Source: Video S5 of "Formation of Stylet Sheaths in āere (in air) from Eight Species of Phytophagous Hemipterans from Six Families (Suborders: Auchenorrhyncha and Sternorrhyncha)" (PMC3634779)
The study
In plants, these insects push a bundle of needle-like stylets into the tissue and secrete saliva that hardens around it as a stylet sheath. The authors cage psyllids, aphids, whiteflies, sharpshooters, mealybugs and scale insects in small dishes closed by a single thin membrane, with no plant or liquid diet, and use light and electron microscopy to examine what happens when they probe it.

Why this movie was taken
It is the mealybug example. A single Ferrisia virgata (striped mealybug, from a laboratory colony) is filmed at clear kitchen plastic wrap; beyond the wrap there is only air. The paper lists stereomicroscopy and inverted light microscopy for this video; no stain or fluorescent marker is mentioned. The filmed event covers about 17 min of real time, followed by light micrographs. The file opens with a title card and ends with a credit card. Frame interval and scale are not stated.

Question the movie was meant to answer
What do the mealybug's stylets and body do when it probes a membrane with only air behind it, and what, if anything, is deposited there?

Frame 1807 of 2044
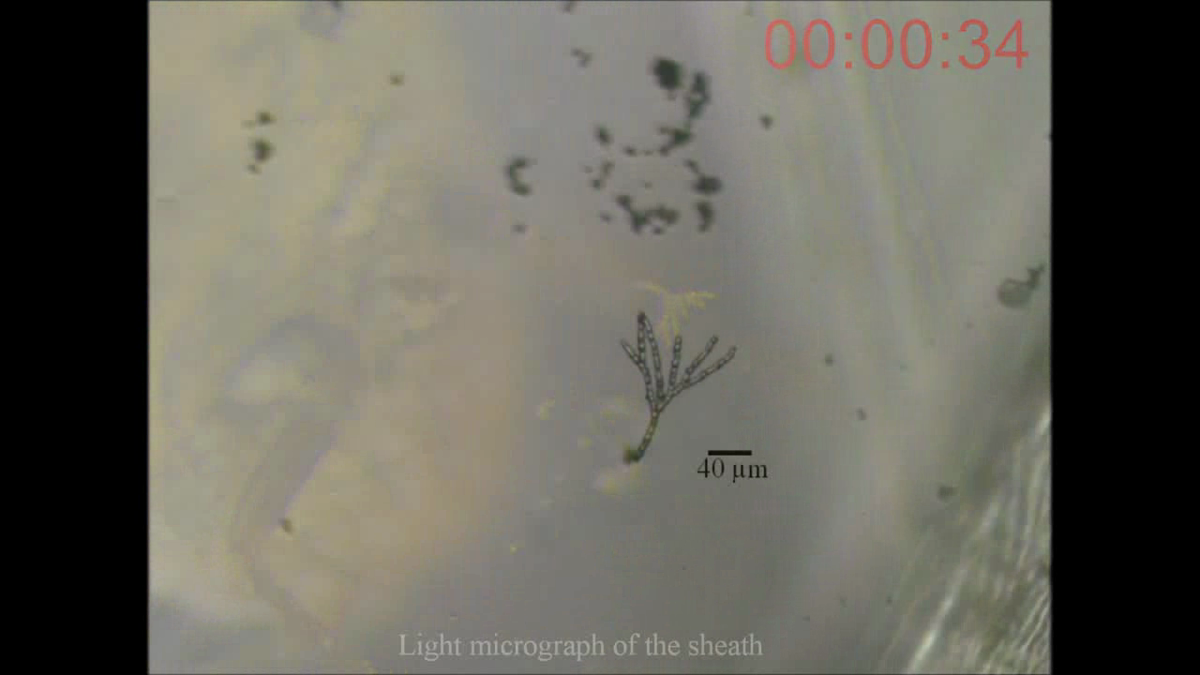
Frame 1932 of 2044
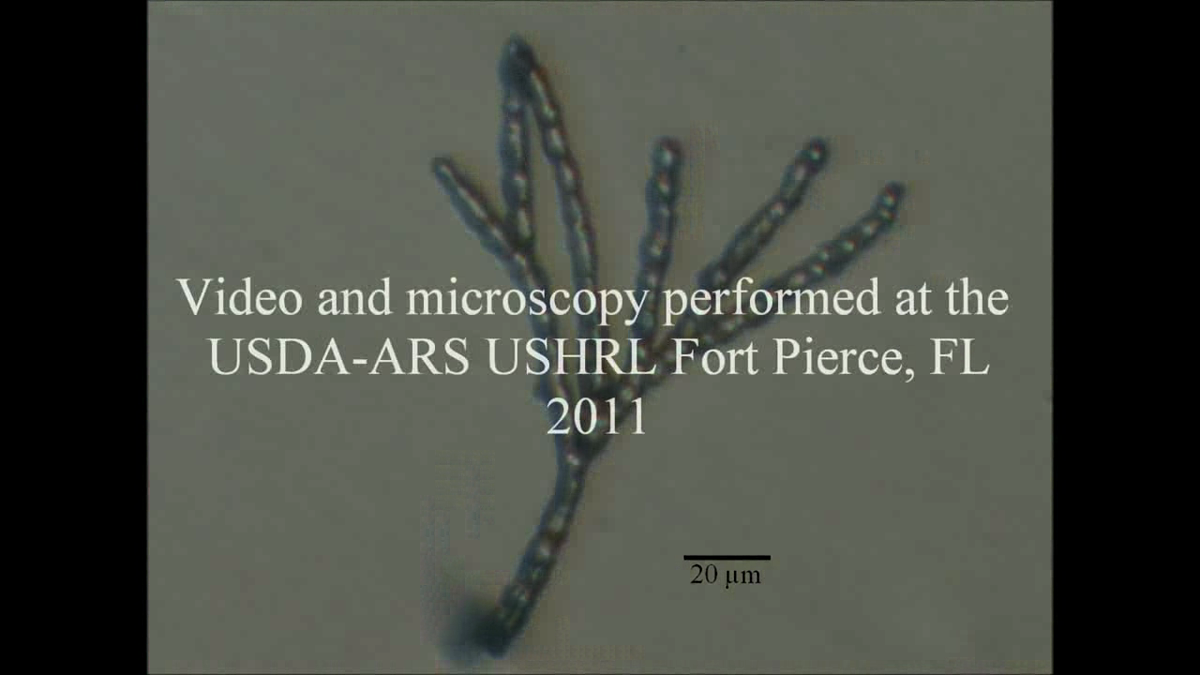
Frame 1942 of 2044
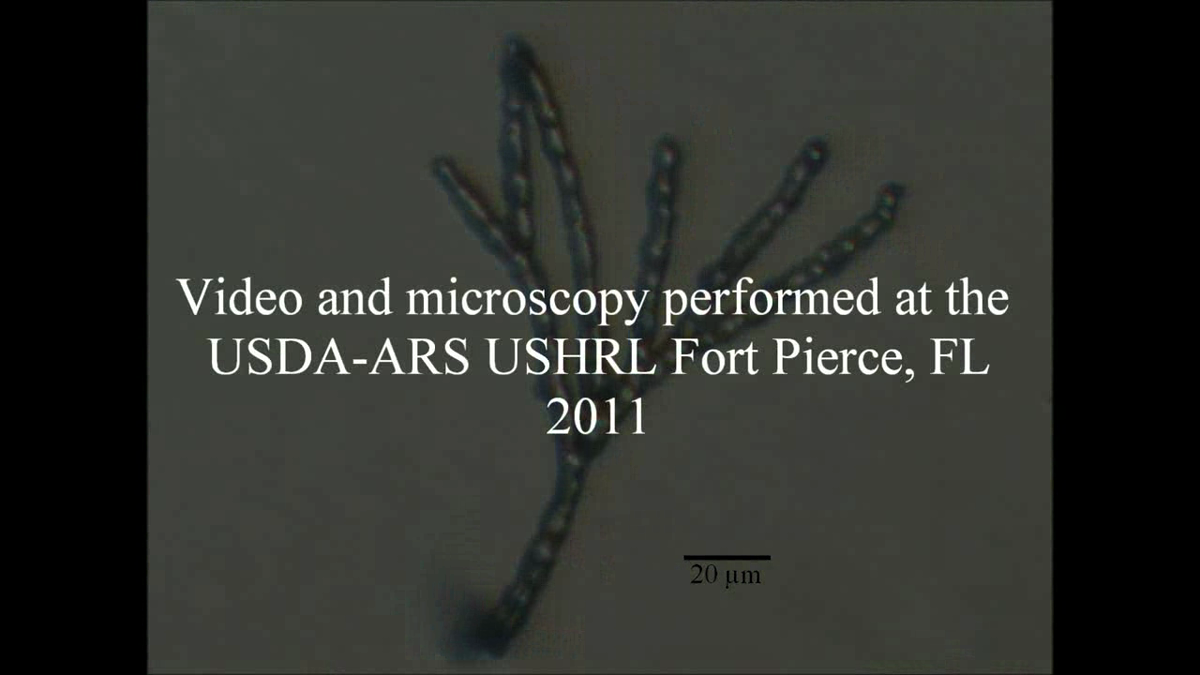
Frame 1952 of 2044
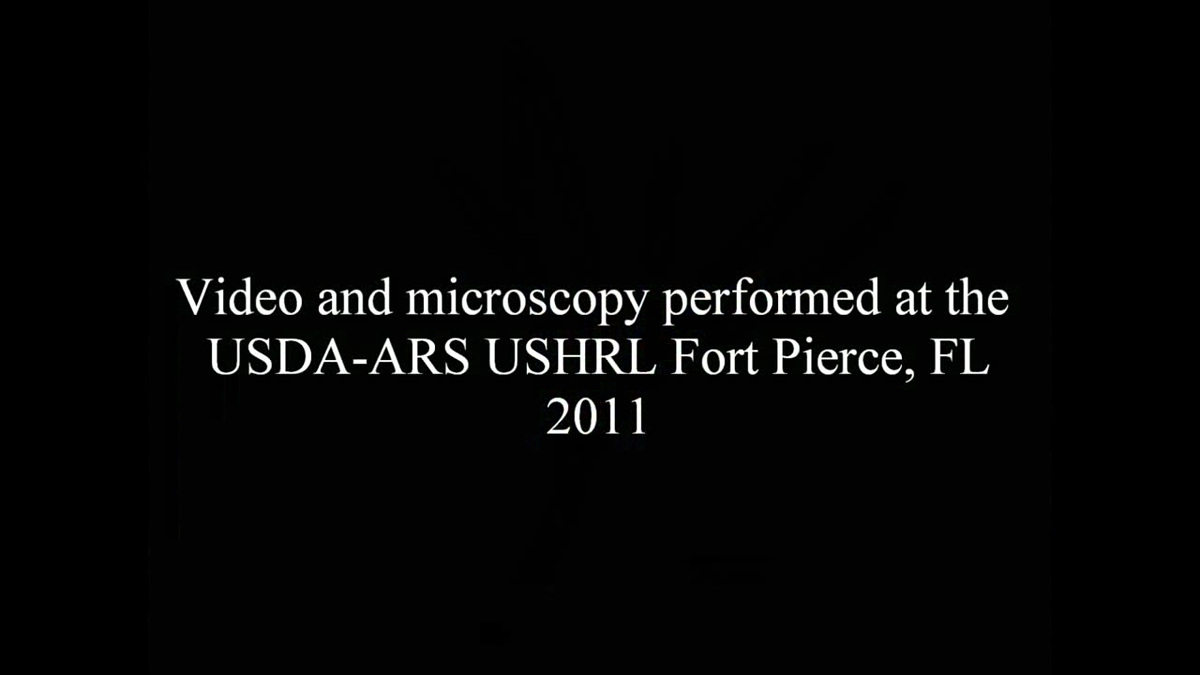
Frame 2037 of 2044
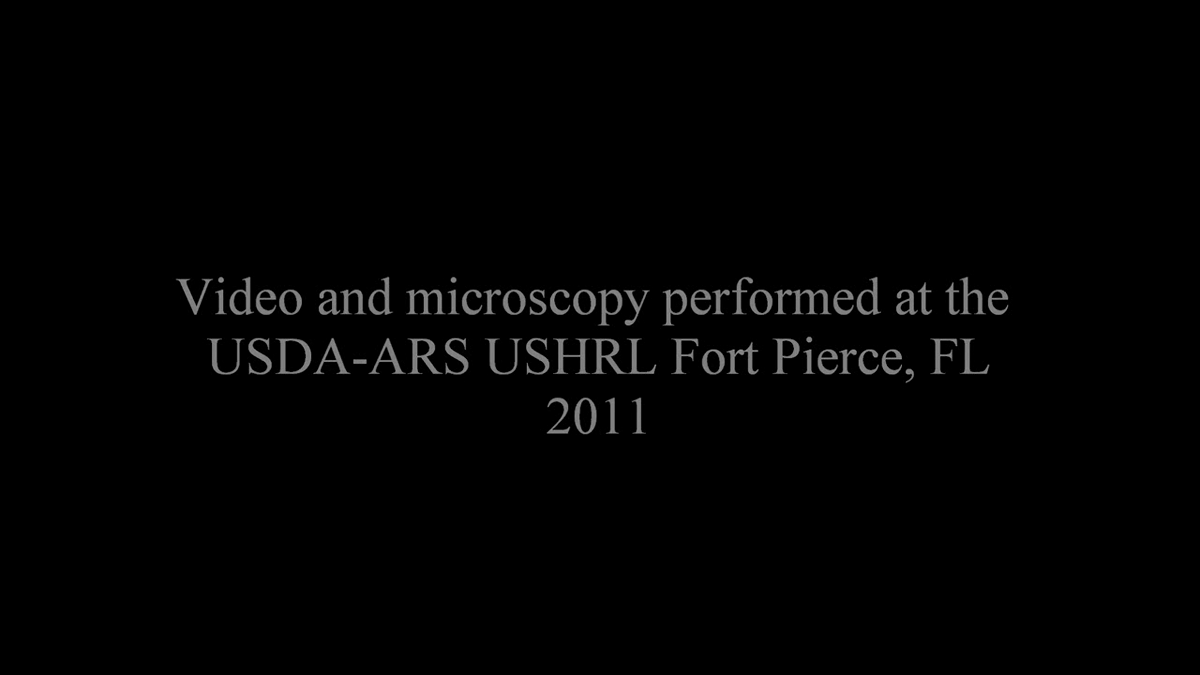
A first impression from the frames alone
All branches stop at a similar reach from the puncture, though mealybug stylets are generally far longer. In the scaled micrograph the five visible branch ends lie roughly 115-145 µm in a straight line from the sheath base and about 75-100 µm from the main junction (my rough readings from the contact sheet; two branches share one end). The bundle stored in a mealybug crumena is generally much longer, so its total length should not set this limit. The insect may abandon each path after a similar extension because the motor program has a fixed length, because unsupported stylets buckle or become hard to steer beyond it, or because it gives up when no cell wall is met. The notes count branches and junction spacing but not this shared limit.

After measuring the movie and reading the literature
One mealybug sheath with near-equal branch ends
In a flat micrograph of one mealybug feeding sheath, all six branches end 125-149 micrometres from the base, but the same sheath seen in place and a second published sheath of this species look more scattered, so no shared limit is shown.

The claim needs many sheaths of this species with visible bases, and that test cannot be run: the movie holds one sheath and the paper one other that can be measured. What can be measured gives a mixed answer.

In the flat micrograph, six of six branches end 125-149 µm along the sheath from its base, a spread of 8%. Shifting the blurred base by 15 µm hardly changes this. The first reader's rough distances are therefore about right. The lengths laid down after each fork are not alike: they run from 27 to 89 µm, and branches starting farther out are shorter. That speaks against a fixed length for each new path. Shuffling the lengths among forks gives p = 0.024, but one daughter per fork gives p = 0.08-0.13, and the test was chosen after seeing the picture.

Other measurements go against the claim. On the membrane, the same six tips lie at more scattered distances from the main junction (CV 0.22-0.24, a check, against 0.12 in the micrograph). The oblique view probably explains this, but it is not support. The paper's Fig. 3E, also F. virgata, has one branch of about 53 µm and six of 13-27 µm, and its tip distances vary by 34-50% for three bases placed on the sheath. Its base is hidden and branches are foreshortened, so it is strong but not final evidence against a species limit. One scale-insect sheath and one psyllid sheath are scattered too (0 of 2 repeat), though one psyllid sheath in Fig. 5C has two branches that look about equal.

The live footage adds little: the farthest tip stays 30-33 px from the bright base spot from frame 620 to 1140, as any hardened sheath would. The two branches sharing an end in the micrograph look separate in situ.

The paper describes partial retraction to a fork but no branch lengths, and suggests that some other insects cut probing short on poor surfaces. The nearest known measurement is in psyllids, whose phloem branches reach just over a third of stylet length. I found no stylet length for this mealybug, so the claim that its bundle is far longer is unverified.

Seen: near-equal reach in one micrograph, with unequal lengths after forks. Untested: every cause, including motor control, buckling and giving up. I rate chance or view-dependent similarity as most likely (about 50%), and compensation within this one bout as an open possibility (about 20-25%).

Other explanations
1. Compensation within this bout (about 25%): after each partial retraction the insect pushes out again to about the same total protrusion, whatever sets that point. For: r = -0.85 between fork depth and later length; the authors describe partial retraction to forks. Against: p 0.08-0.13 with one daughter per fork; Fig. 3E. Stylet protrusion itself was never measured.
2. Buckling or steering limit of unsupported stylets (about 10%). For: the sheath bends at the stem/junction at frames 1161-1301. Against: one scale-insect branch reaches 135 µm beside others of 53-93, a different insect. No force data.
3. Giving up when no plant is sensed (about 10%). The Discussion proposes this for aphids, whitefly and sharpshooter, not the mealybug. It would explain short sheaths, not equal ends.
4. Fixed length for each path (under 3%): 27-89 µm after forks speaks against it.
5. Breakage (under 2%): tips look rounded.
Total stylet length as the limit: not tested. I found no open measurement for this species, so 'far longer' is unverified.

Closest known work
Nearest: PMC3608565 (passages opened). Psyllid stylets average 611 µm in adults, and sheath branches ending in phloem reach 232 µm, over a third of stylet length. Same: branches use only part of the stylets. Different: in plants, another family, no equal reach.
PMC3634779 (opened): source; same sheath shown, reach not measured.
PMC3462764 (passages): aphid sheath of about 52 µm in diet with three short branches 12-17 µm apart, and sheaths of variable length.
PMC4208817 (passages): psyllid sheath ends and branching in citrus; no equal reach seen in the passages.
PMC4199356 (passages): mealybug probing of membranes by electrical recording; no sheath lengths in the passages.
Left as new: only the measured near-equal reach, with unequal lengths after forks, in 1 mealybug sheath.

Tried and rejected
My first draft ranked compensation within the bout as the best reading at 55%; the in situ measurement and the one-daughter test lowered it. Automatic tracking first leaked into a leg and was redone in a tighter window. Scaling the live view with the Fig. 3D bar gave roughly 180 µm, longer than the micrograph; the bright base spot may be the labium tip, so it was not used, and the mismatch is unresolved. A free search for a base in Fig. 3E found a low CV off the sheath, so the statistic is fragile when the base is unknown. Searches for mealybug stylet length found nothing usable.

